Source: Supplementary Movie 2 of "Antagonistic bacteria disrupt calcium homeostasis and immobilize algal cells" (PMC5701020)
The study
The authors examine how the soil and freshwater bacterium Pseudomonas protegens interacts with the single-celled, biflagellated green alga Chlamydomonas reinhardtii, and test what compounds secreted by the bacterium do to the alga. One of these is orfamide A, a cyclic lipopeptide.

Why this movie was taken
It is the "before" recording of a before/after pair. Wild-type C. reinhardtii grown in TAP medium was placed as a drop of about 20 µl on a glass slide (about 3 × 10^6 cells per ml) and filmed before orfamide A (35 µM final) was added; a separate movie shows cells after the addition, and another pair uses methanol, the solvent, as control. No bacteria and no compound are present here. Single-panel bright-field view (×200 according to the paper), grey scale, with no fluorescent marker or stain. Printed scale bar 100 µm. The file has 300 frames; no clock is printed and the frame interval is not stated.

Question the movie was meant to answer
What is the motility of the algal cells in the drop before any treatment, as a baseline for comparison?

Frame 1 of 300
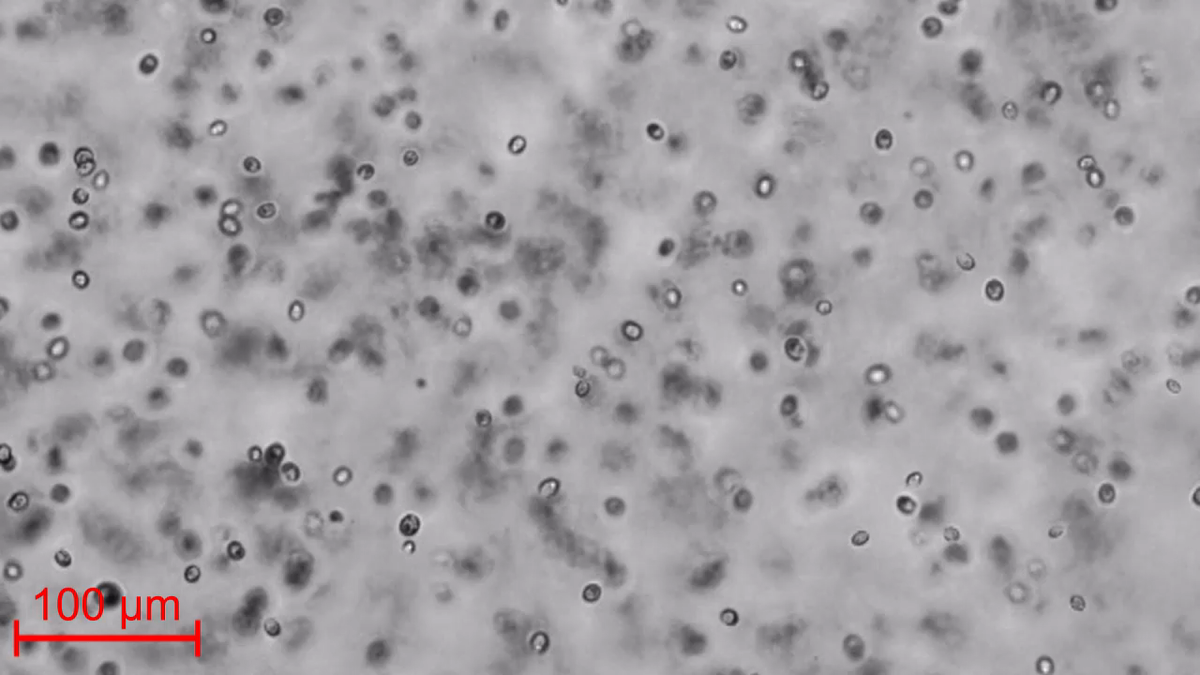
Each ovoid body is a single Chlamydomonas cell, a walled alga with one large cup-shaped chloroplast and, at its front end, two flagella about as long as the cell. From other work, dynein motors slide the flagellar microtubules to drive a breaststroke-like beat of around 50 Hz, pulling the cell forward at roughly 100 µm/s or more while it rotates about its long axis. An eyespot and calcium-dependent changes in the beat let it steer to light and reverse briefly when startled. Those calcium-controlled flagella make swimming a sensitive readout for a bacterial lipopeptide; this untreated drop sets the baseline.

The population here is dense and looks intact: cells mostly 7–12 µm long, with smooth, closed outlines, some round and some oval, probably reflecting both orientation and growth stage. They occupy the full depth of the drop, since sharp cells lie among many blurred ones above or below focus. Most stand singly, though a few touch or overlap, which could be chance crossing in depth, loose clumping or recent division. The flagella are too thin to resolve, so one frame cannot separate swimmers from resting cells; displacement in later frames must show who is motile.

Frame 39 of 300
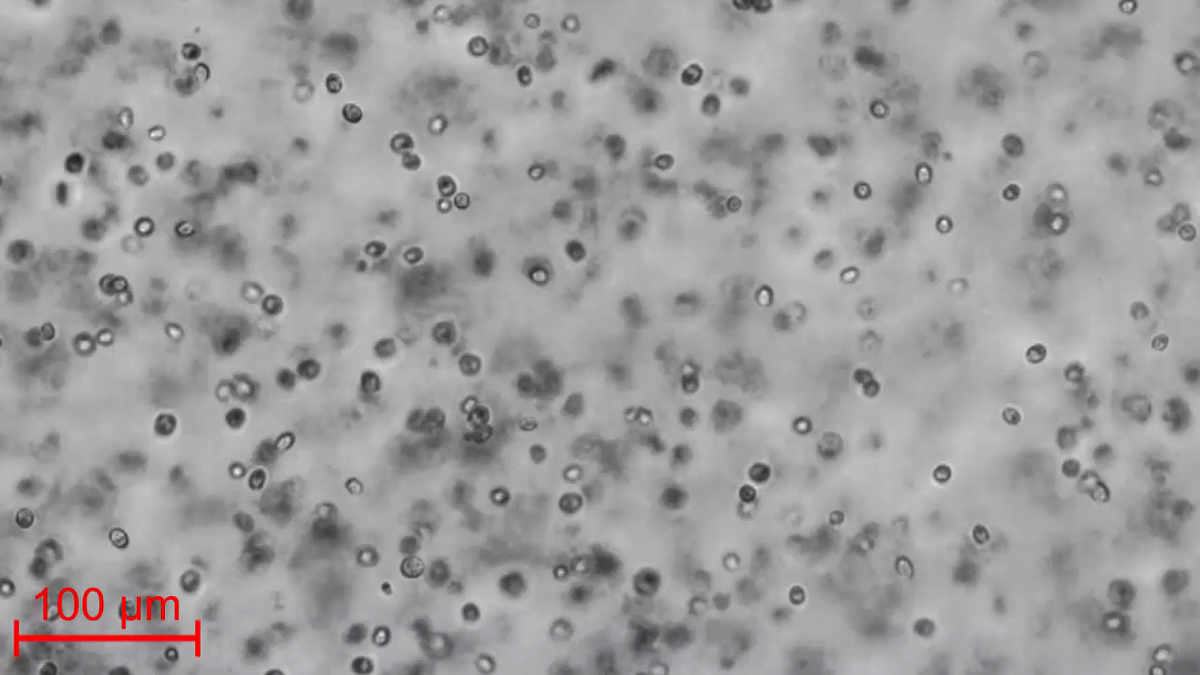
The population is motile. In single-frame steps many cells can be followed, and they move through the medium on their own headings at a median of about 13 µm per frame, presumably pulled by their unresolved flagella. Six or seven frames apart, a swimmer has therefore crossed tens of micrometres and passed its neighbours, so the in-focus view looks completely rearranged.

A small minority behaves differently. A few sharp, smooth-walled cells and a dark bead keep their spacing and creep together, mostly by 1–3 µm per frame, as passive bodies in drifting fluid would. These are probably non-swimmers, at most about 5% of the sharp cells. The file's time steps are uneven, with every third one about half as long, so apparent speed must be averaged over several frames.

The sharp trio in the lower left disperses within a few frames, which favours a chance crossing. The dark, out-of-focus mass beneath it does not: it drifts slowly and stays recognisable for over 30 frames, so it is probably a loose clump or debris at another depth. The left half is more crowded than the right, though the swimmers' headings show no shared direction.

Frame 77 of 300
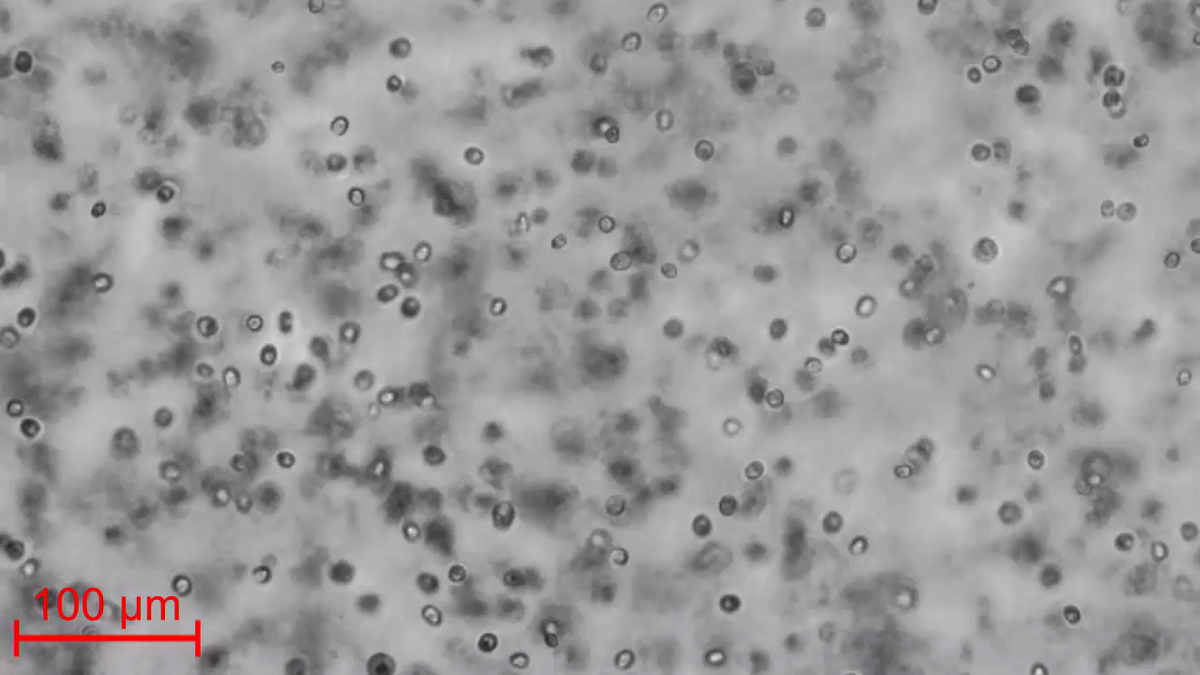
The cells keep swimming at an undiminished level: those that can be followed move through the medium at a median of about 14 µm per frame, no slower than before, and on many headings. Sustained speed suggests that the flagella are still beating and supplied with ATP, with no sign that handling has made cells shed them. The lack of a shared direction argues against a strong response to light.

A few sharp cells do not swim. They move together with small particles, down the field at about 2 µm per frame, and hold their spacing for ten frames or more, as immotile algae carried by a drifting fluid or slide would. They make up only a few per cent of the in-focus cells. I cannot tell whether they lack flagella, have paused or are dead.

The left side stays more crowded, in both sharp and blurred cells, even as individuals are replaced. A thicker part of the drop, slow convection or a weak light bias could each explain that.

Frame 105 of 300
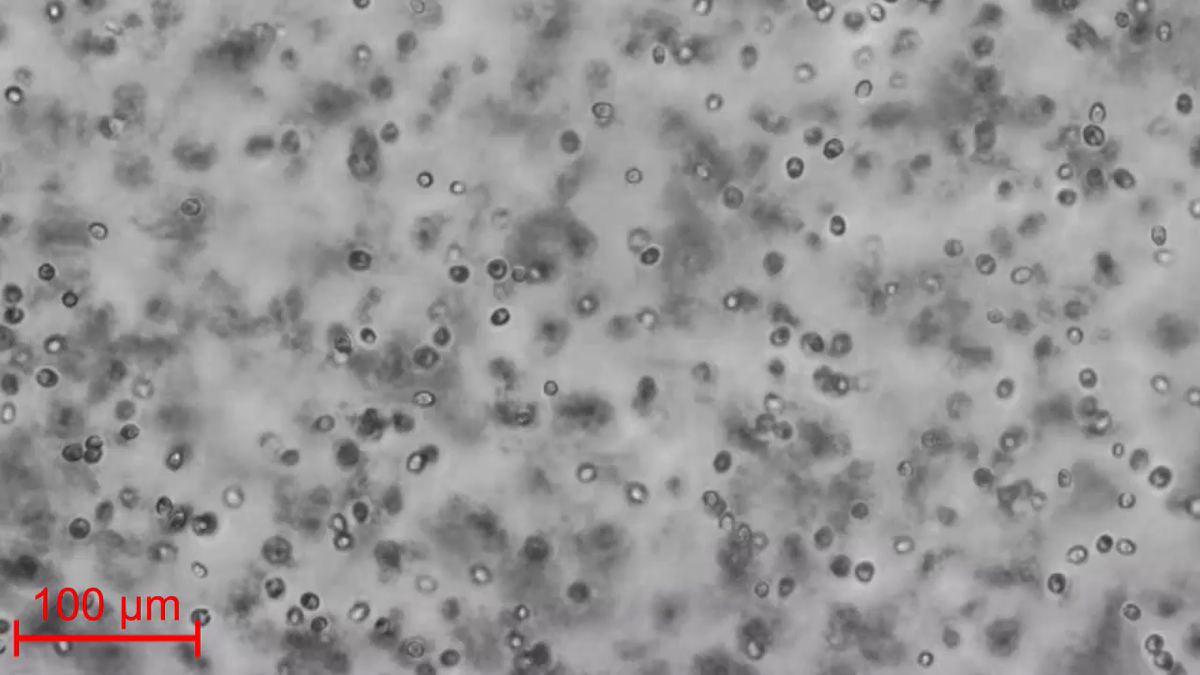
The algae stay in steady baseline swimming, at a median of about 16 µm per frame relative to the medium. Sharp neighbours sit only about 20–40 µm apart, so a swimmer passes its neighbours within a few frames. That is why the in-focus cells appear to be replaced every four or five frames. The rest of the medium moves much more slowly, at about 4 µm per frame down the field, so flow alone cannot explain the turnover.

Most of the dark patches, where several out-of-focus cells overlap, form and dissolve between samples, which fits cells crossing at different depths better than lasting clumps. Few cells now keep pace with the drift, roughly 1–2% of the sharp ones, so nearly all the cells in focus are swimming.

The view is slowly becoming more crowded, by roughly a fifth since the start. The left half is still somewhat darker with blurred cells, but the right half is filling in, which weakens the case for a steady light bias. Cell outlines remain intact.

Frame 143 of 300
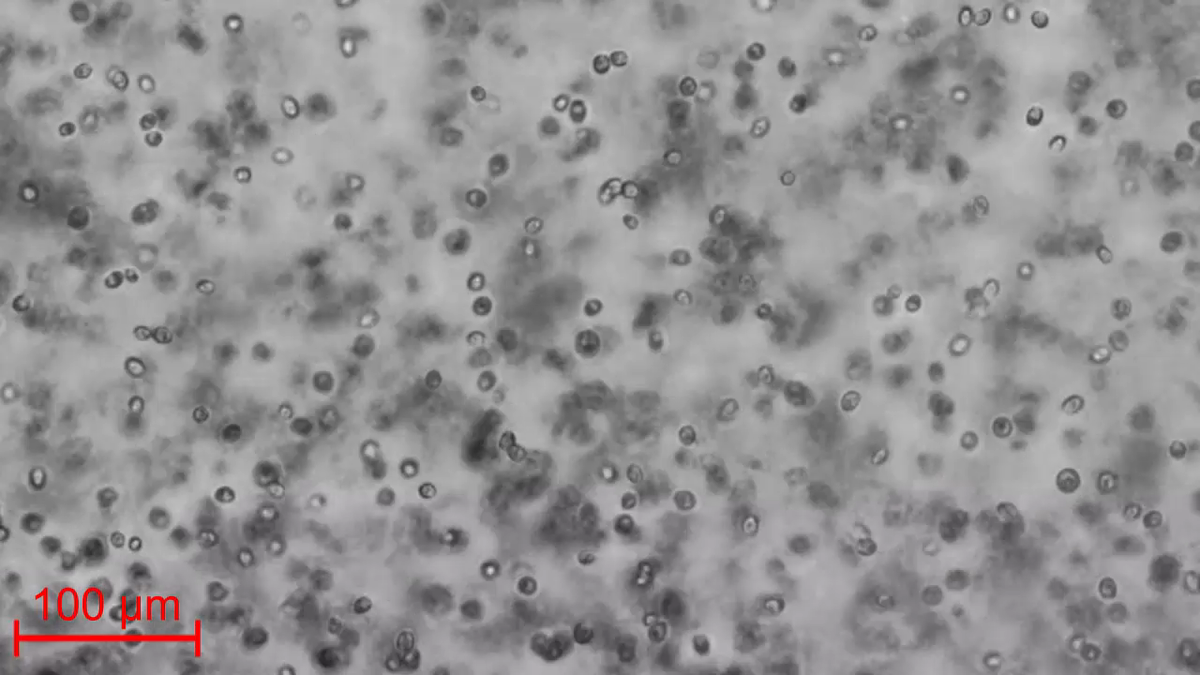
The algae are still swimming at baseline, at a median of about 15 µm per frame relative to the medium, with no slowing. Tight groups of several cells, such as one midway through the interval in the lower left-centre, hold together for only two or three frames. This suits passing swimmers better than cells adhering by their flagella. The background drift is uneven, nearly stopping around the middle of the interval and then picking up to several µm per frame, while the swimmers keep their pace. Their motion is therefore not set by the drift.

The crowding may be informative. At the stated 3 × 10^6 cells per ml, a layer 30 µm deep across this field should hold only about 20 cells, yet roughly a hundred have sharp outlines. Swimmers may therefore be enriched near this plane. In other work, Chlamydomonas gathers at surfaces through flagellar contact, and by swimming upward or toward light. A higher true density or a thicker usable focus could also explain it. Crowding has built up gradually since the start and rises only slightly here.

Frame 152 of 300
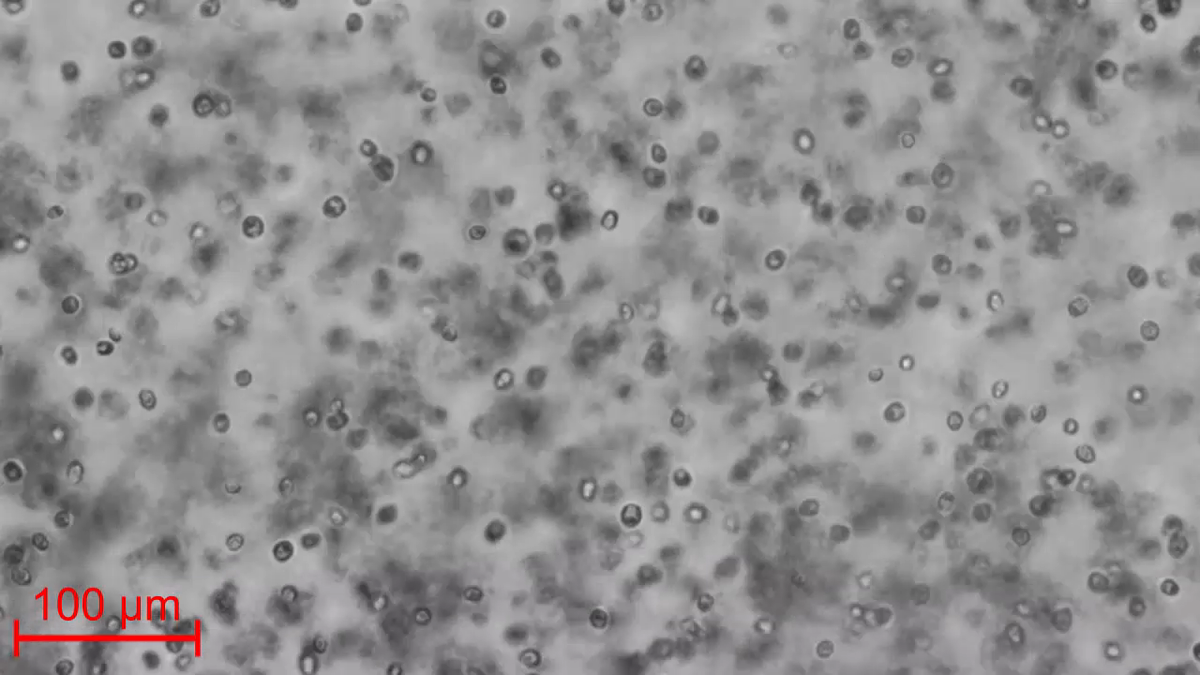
The algae are swimming on separate headings, and this interval shows single paths plainly. One alga in the upper left can be followed through nine consecutive frames. It swims almost straight to the right for about 90 µm, roughly 11 µm per frame, while a dark speck nearby drifts only about 4 µm per frame in a different direction. A pair left of centre moves downward and opens from nearly touching to about 15 µm apart. Neighbours parting while the fluid carries everything one way is what independent flagellar propulsion does and bulk flow cannot.

The runner's steps alternate regularly, two of about 14 µm and then one of about 7 µm. The short step recurs in every moving object, so it reflects an uneven frame interval and not a change in the beat. The 2–8 µm shifts of neighbouring cells at the end fall in one of these short steps and do not mark slower cells.

Other swimmers cover a median of about 17 µm per frame relative to the medium. If typical speed is near 100 µm/s, frames average roughly 0.1–0.2 s apart. Motility is not declining.

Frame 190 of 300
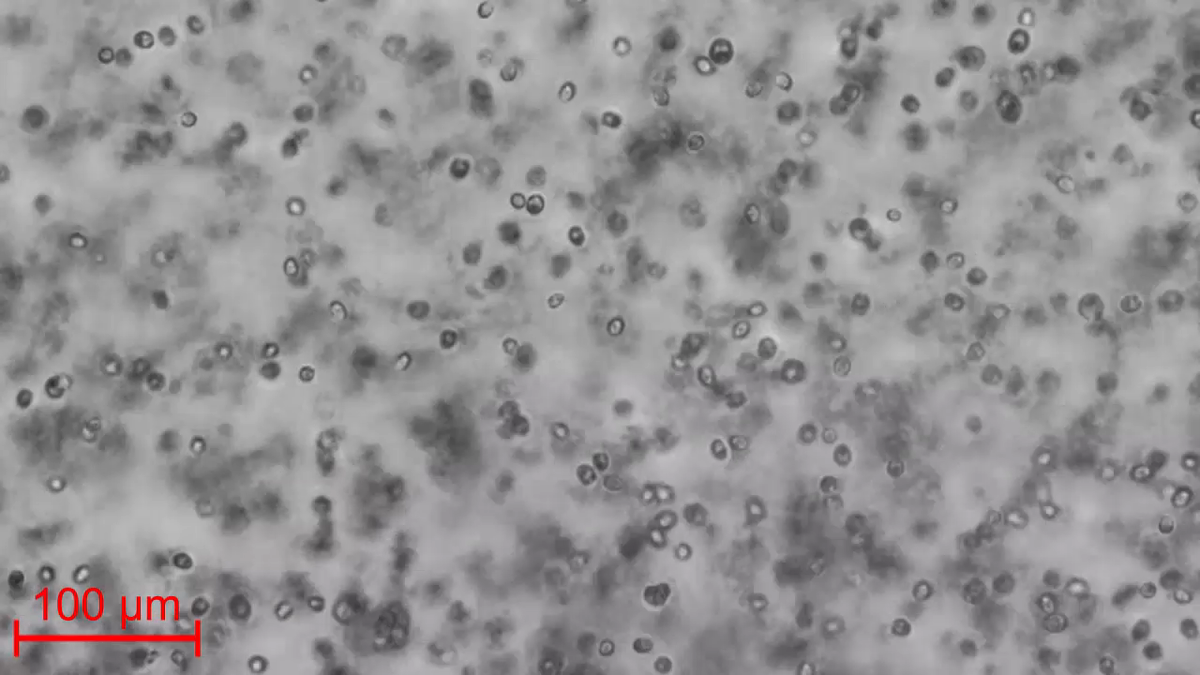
The algae keep up baseline swimming, with no sign of slowing: cells followed in single-frame steps move at a median of about 16 µm per frame through a medium that drifts at only about 4. The clearest picture of independent swimming is a loose group of roughly ten sharp cells near the centre about six frames before the end, which has dispersed by the current frame. Cells joined by flagellar adhesion or held in a shared wall should have stayed together, so this was probably a chance convergence of swimmers.

A small number of sharp cells, a few per cent, do not swim and instead travel with the drift, some for nine to thirteen frames. Cell size varies about twofold, from roughly 7 to 13 µm. From other work, Chlamydomonas grows several-fold in volume before dividing by multiple fission and loses its flagella around division, so a mixed-stage culture would be expected to include some non-swimmers. Whether these drifting cells are dividing cannot be told, and a few tightly packed or lobed bodies remain ambiguous between division and overlap in depth.

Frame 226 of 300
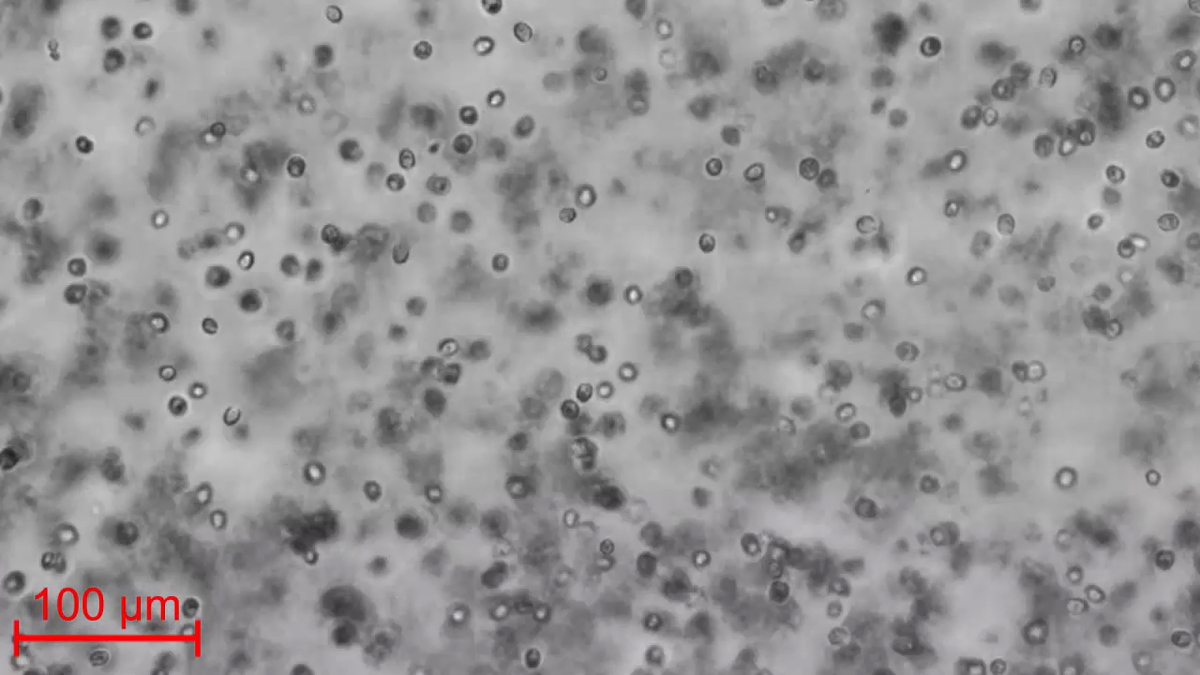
The algae keep swimming at baseline, and the suspension now offers an internal control for flow. A tiny speck, much smaller than a cell and probably debris, moves steadily downward on the left side by about 140 µm in 36 frames, about 4 µm per frame. Other passive bodies across the field move in the same way, so the fluid or the slide is drifting at about that rate.

Non-motile algae should travel with the drift and keep their spacing, and a few do: early in the interval two sharp cells on the left, about 50 µm apart, move down together for at least seven frames at the same rate. Most sharp cells do not. The ones that can be followed move relative to the medium at a median of about 17 µm per frame, several times faster than the drift and on varied headings, as beating flagella would make them do. The view therefore holds a large swimming majority and a few passive cells. I see no lasting clumps.

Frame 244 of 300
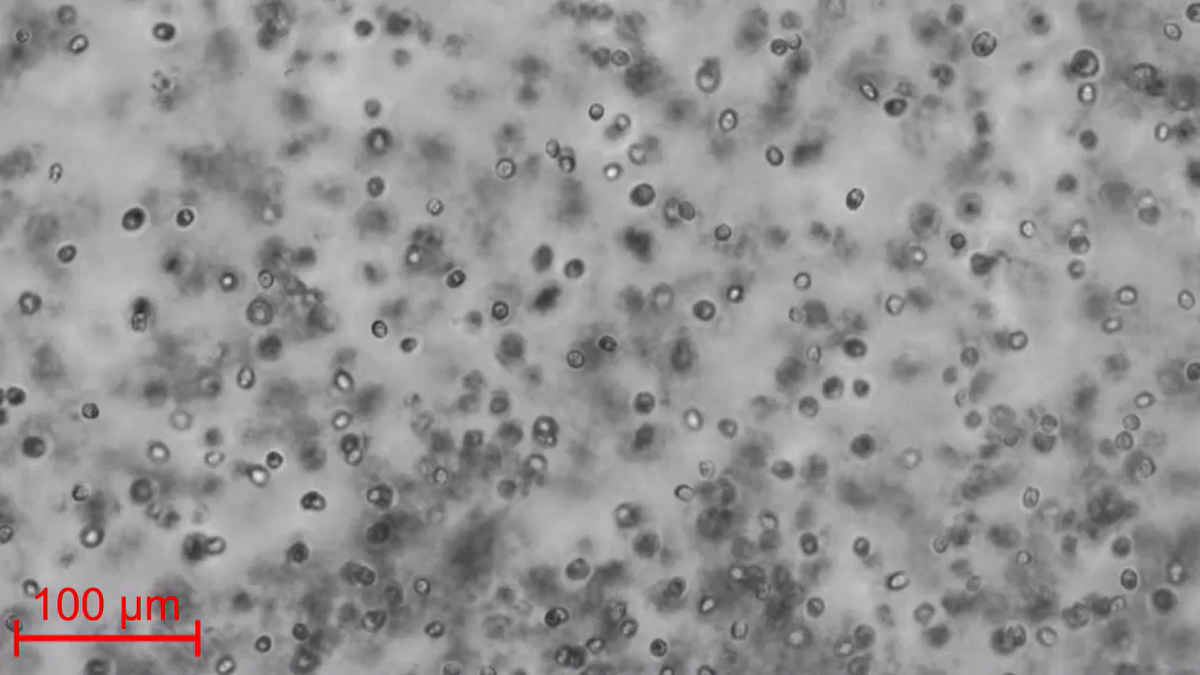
The algae keep swimming at baseline. Cells followed in single-frame steps cover a median of about 17 µm per frame through the medium, so in three frames a swimmer travels about 50 µm, enough to pass a neighbour or leave focus. Drift over the same time would carry a passive group only about 14 µm and leave its arrangement recognisable. That difference explains why the in-focus pattern is scrambled so quickly.

A small two-lobed object near the left edge gives a second drift marker. It can be followed throughout, moving about 70 µm down the field in 18 frames, nearly 4 µm per frame, and it could be debris or a non-swimming pair. Some sharp cells elsewhere drift at similar or slightly higher rates without swimming.

Blurred cells are denser in the lower half than the upper, a difference that was almost absent at the start. Because the drop presumably lies flat on its slide, this is crowding across the field and not settling, which would act through the depth.

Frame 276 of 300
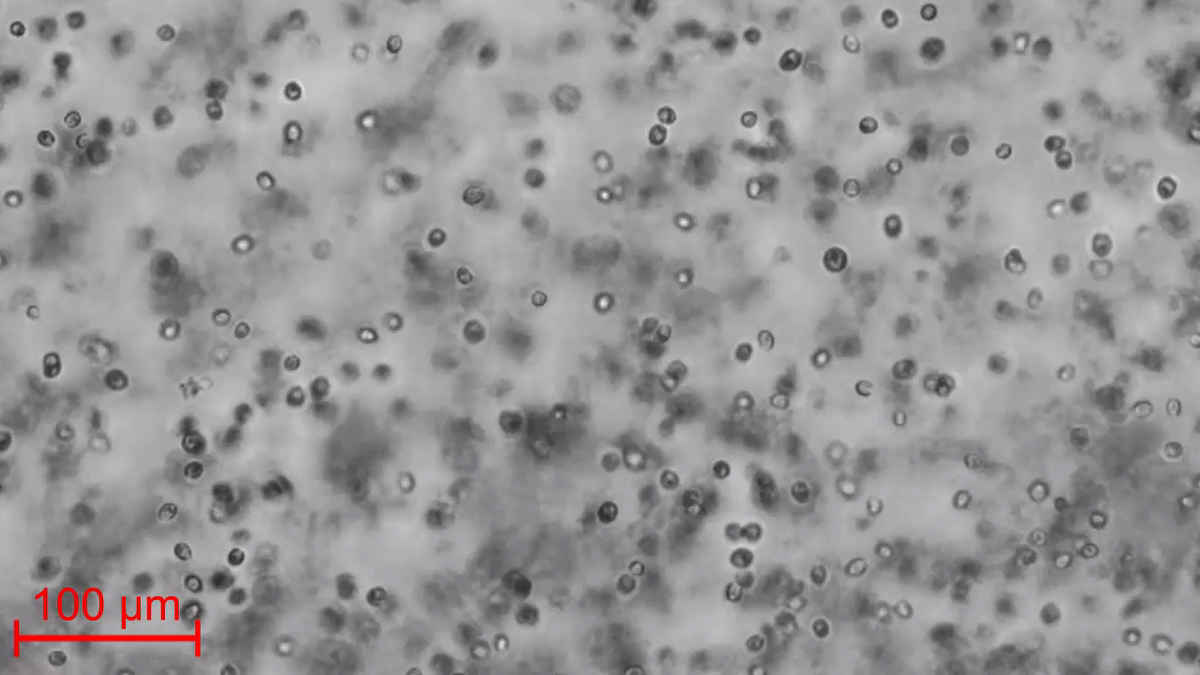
The algae are still swimming, at a median of about 16 µm per frame relative to the medium, and the medium itself now gives a clear reference for it. An irregular granular clump, probably debris or wall remnants of a dead cell, can be followed near the cells through the interval. It travels about 165 µm in 32 frames at a nearly constant 5 µm per frame, as expected of something passively carried by flow or slide drift. Cells come close to it and move on: those within about 40 µm late in the interval are not beside it six frames later. Because the clump stays reasonably sharp, this comparison is close to the cells' own focal plane, so flow at another depth is a weak explanation and flagellar propulsion a strong one.

A few sharp cells do move exactly as the clump does, for ten frames or more, and are probably immotile. They show what passive algae look like here and underline how few they are. Blurred cells stay denser in the lower half throughout; thicker fluid, flow or weak phototaxis could explain it.

